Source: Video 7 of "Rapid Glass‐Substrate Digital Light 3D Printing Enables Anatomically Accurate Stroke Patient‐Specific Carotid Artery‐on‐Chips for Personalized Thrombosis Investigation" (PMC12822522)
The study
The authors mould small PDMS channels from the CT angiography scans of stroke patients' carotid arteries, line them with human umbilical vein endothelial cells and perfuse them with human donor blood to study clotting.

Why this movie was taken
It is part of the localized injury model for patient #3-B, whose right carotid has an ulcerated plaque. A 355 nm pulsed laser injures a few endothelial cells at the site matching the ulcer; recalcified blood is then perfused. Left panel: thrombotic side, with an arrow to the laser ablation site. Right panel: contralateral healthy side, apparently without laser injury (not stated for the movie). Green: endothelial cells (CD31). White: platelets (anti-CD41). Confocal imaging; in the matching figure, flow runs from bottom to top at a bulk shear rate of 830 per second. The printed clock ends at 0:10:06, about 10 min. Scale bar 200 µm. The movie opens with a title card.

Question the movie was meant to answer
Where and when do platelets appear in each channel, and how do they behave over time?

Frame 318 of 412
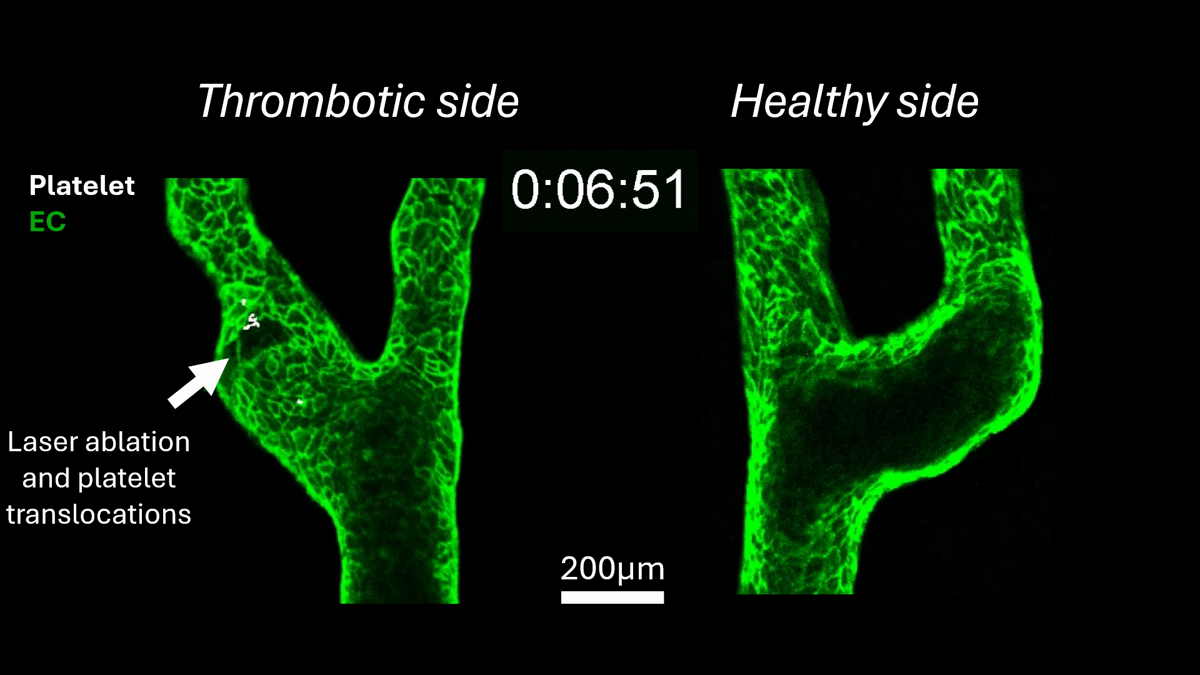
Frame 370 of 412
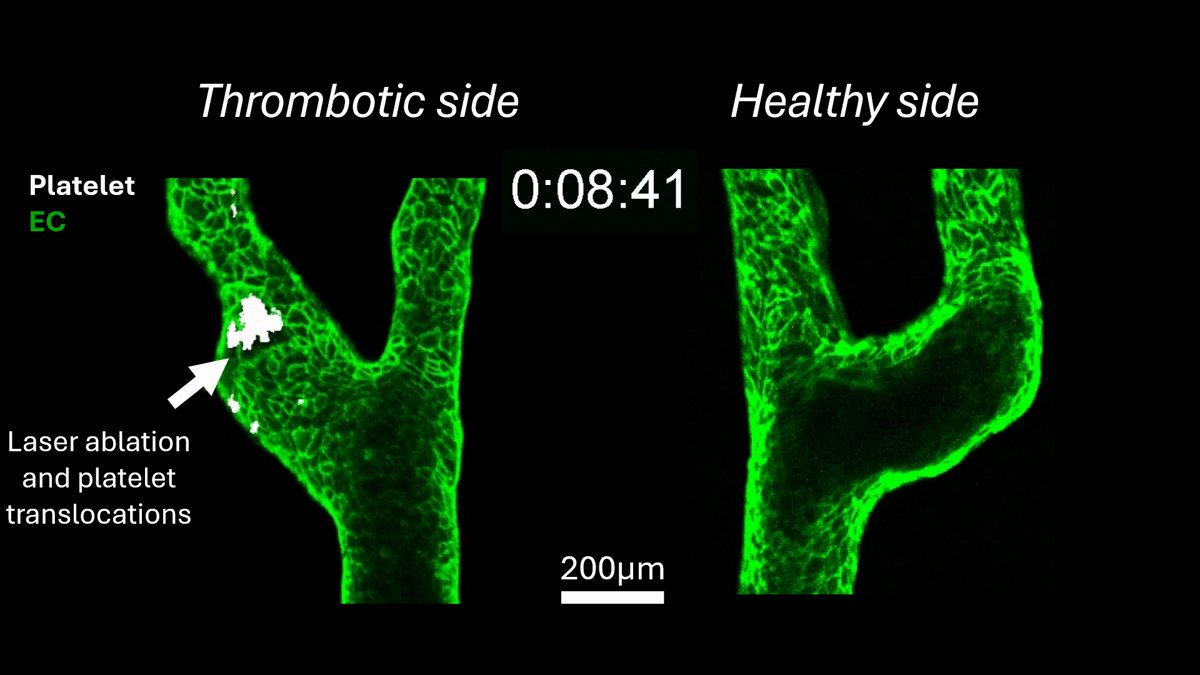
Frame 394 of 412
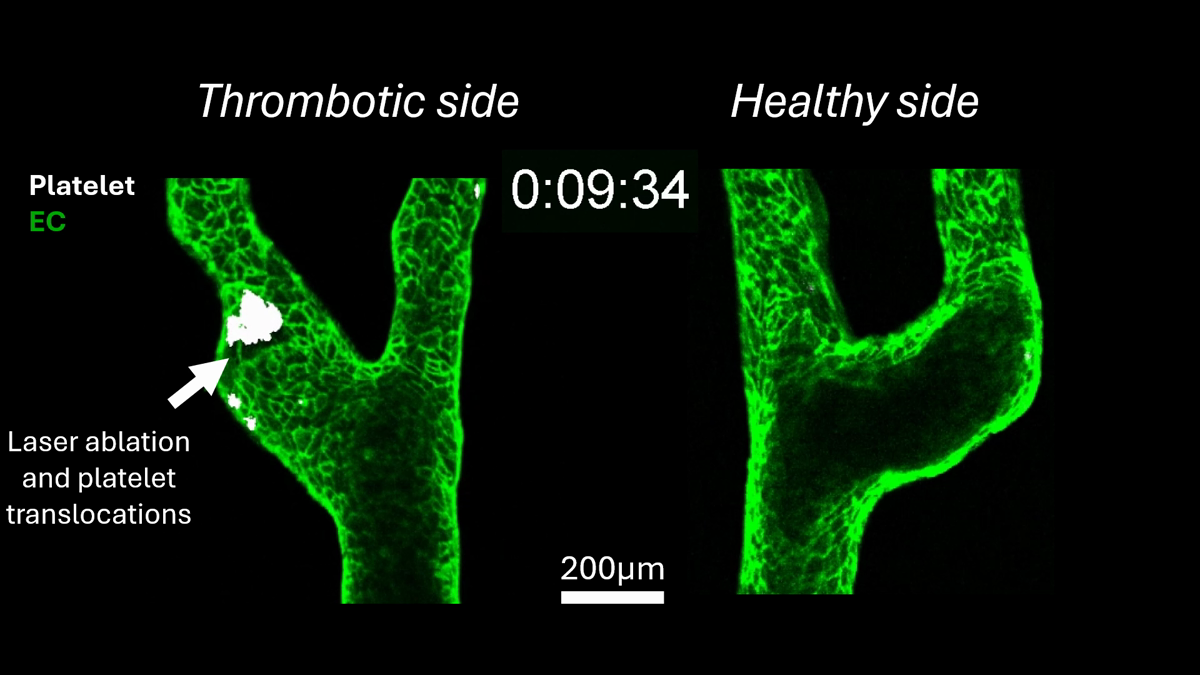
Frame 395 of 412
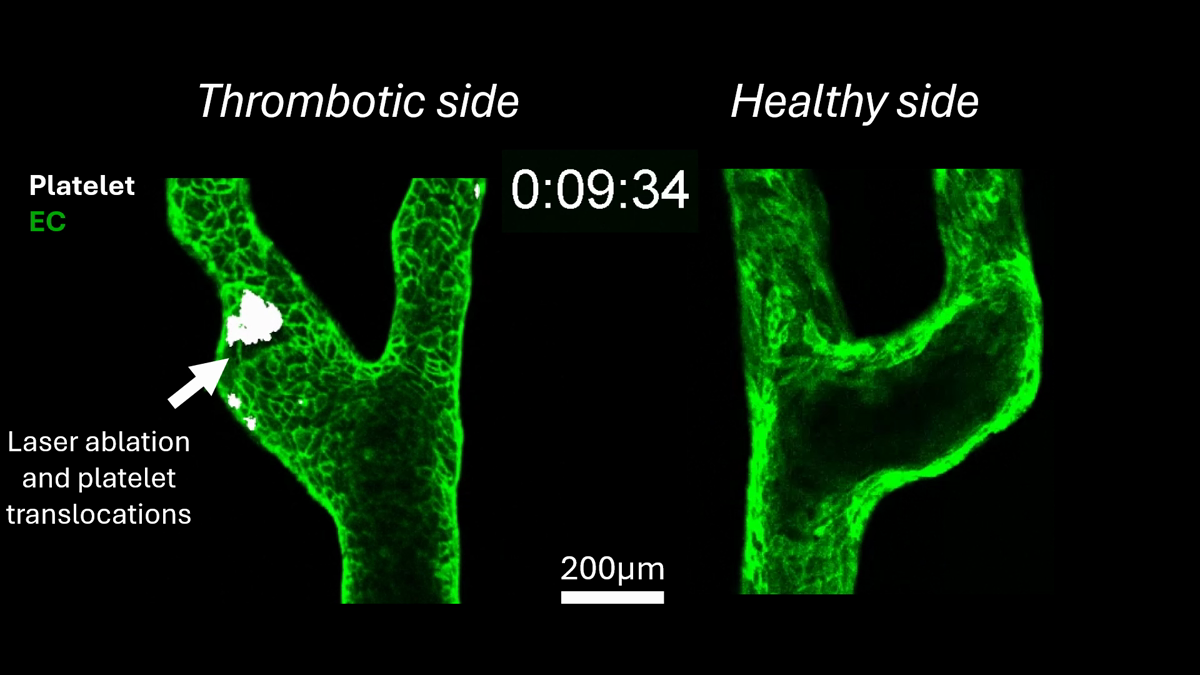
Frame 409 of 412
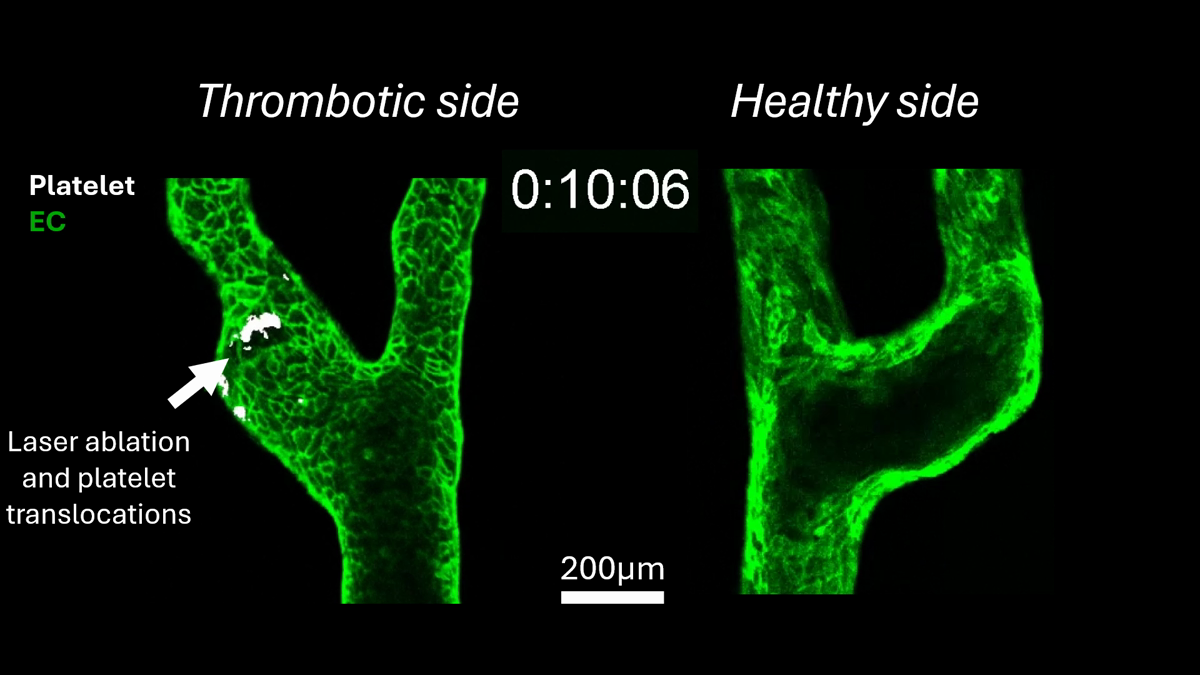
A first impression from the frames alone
The thrombus breaks selectively: platelets over intact-looking cells leave, those on the injury stay. By 10:00 nearly 60% of the area is gone. Cover over neighbouring CD31-positive cells falls by nearly four fifths, while cover over the gap hardly changes at the break, and CD31-positive cells reappear beneath. The injury may act as an anchored root with a poorly attached overhang downstream, which would make overhang size a predictor of embolization. Different drag on the downstream part could give the same pattern.

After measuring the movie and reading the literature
Downstream part of clot breaks off; upstream stub stays
Just before ten minutes, one platelet clot at a laser-made gap in the vessel lining lost its downstream three-fifths in a single imaging step and left a stub at the wound, but a plain break across the flow gives nearly the same pattern and smaller losses did not consistently spare the wound.

The tests that would decide this claim, namely 3D attachment, repeat breaks, and wounds at equal shear, cannot be run on these files, and the tests that can be run do not favour the wound as anchor. Over 57 acquisition steps, platelets on the wound were kept more often than those over cells in 27 and not in 30. Among 10 net losses above 15%, 7 favoured the wound, 2 did not and 1 removed everything; only one of the ten was large.

That one large break is real. Within about 6.5 s the clot's area falls 59%, from 1800 to 745 pixels, with no drift or display change in that panel. With the wound outlined from the CD31 lost at ablation, cover over it is 443 pixels before and 436 after, while cover over remaining cells falls 78%. The CD31 pattern that reappears matches the one seen before the clot. The first reader's figures therefore hold for this step.

They do not show anchoring. The clot touches the wound only at its upstream end, because flow runs from bottom to top. A straight cut across the flow, removing the same area at any tilt from 0 to 50 degrees, keeps 91-100% of wound cover and 19-22% of the rest; the real break kept 92% and 22%. Cells within 12 µm downstream kept 206 of 239 platelet pixels, like the wound itself. Platelets beside the wound were mostly lost (13 of 67 kept), which first looked like anchoring, but cuts tilted 40-50 degrees do the same. In the 45 s before the break, wound cover had already fallen 45% while cover over cells grew, and an earlier small deposit left completely. Against my own reading, such straight cuts match only 82-87% of pixels, and Fig. 6d shows a remnant at the gap again, so some holding by the wound remains possible.

What is seen is one clot losing its downstream part. The cause is untested: platelets were recorded in one plane 30 µm above the lumen floor, and the movie ends one acquisition after the break.

The source paper already reports repeated break-off here and links it to high shear. Its high-shear box lies downstream and its low-shear box around the wound, so shear and substrate are not separated there either. A stable base under a dynamic shell after laser injury is known (PMC8913794). What is left as new is a pixel comparison for a single break.

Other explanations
1. Wound as anchor (first reader's view): the wound's downstream rim holds the clot. For: 436/443 px wound cover after the break; side pixels; remnant at the gap again in Fig. 6d. Against: 27 of 57 steps only, earlier 45% loss of wound cover, full clearance at 246-249, straight-cut result. About 20%.
2. Core and shell independent of substrate: compact inner part stays, loose outer part leaves. For: known laser-injury architecture. Untested here, with no fibrin or activation signal in the movie; compatible with the best explanation. About 10% as a separate main cause.
3. Single-plane effect: the mass lifts or tilts out of the platelet plane rather than leaving. For: one plane; a small hole at (262, 311) seen at 398, 401 and 407 is filled at 404. Against: CD31 reappears beneath and the loss persists in the next, last acquisition. About 5%.
4. Splice, drift or display change in the left panel: excluded by registration and unchanged green. Under 2%.

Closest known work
PMC12822522 (source, opened): nearest; same site, repeated break-off, attributed to shear. Left as new: only the pixel comparison of wound and cell cover, for one break.
PMC8913794 (opened): nearest outside; laser injury in mouse veins gives fibrin and a P-selectin core at the injury under a dynamic platelet shell. Same stable base at the injury; no selective break measured.
PMC13453558 (opened): chip clots at 3500 per second partly detach before fibrin stabilises them, 6 of 16 clots; no wound edge in that comparison.
PMC8745592 (opened): Syk inhibition breaks down thrombi on collagen or plaque, leaving a monolayer; drug-induced.
PMC7224566 (opened): model; looser shell deforms more downstream and pieces detach.
PMC2853564 (opened): more emboli from plaque thrombi under P2Y12 block; passages read do not analyse position.

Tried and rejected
Splice, drift, display change at the break: rejected. Mask and threshold choice: direction robust. 'Injury platelets stay' as a rule over time: not supported, 27 of 57 steps. Side pixels as proof of anchoring: withdrawn, since tilted cuts at 40-50 degrees also remove them. Random survivors: compact patches kept as much gap in 7% and random-direction cuts in 24% of placements, so one break is weak evidence. Creep as tracked motion: not claimed; the main clot's centre moved about 10 px (20 µm) downstream, but that mixes growth, loss of a side lobe and sliding. Healthy panel as control: frozen from 395. Video 6: no comparable isolated break. Not possible with these files: attachment height, activation, fibrin, repeat breaks with shear and wound position separated.

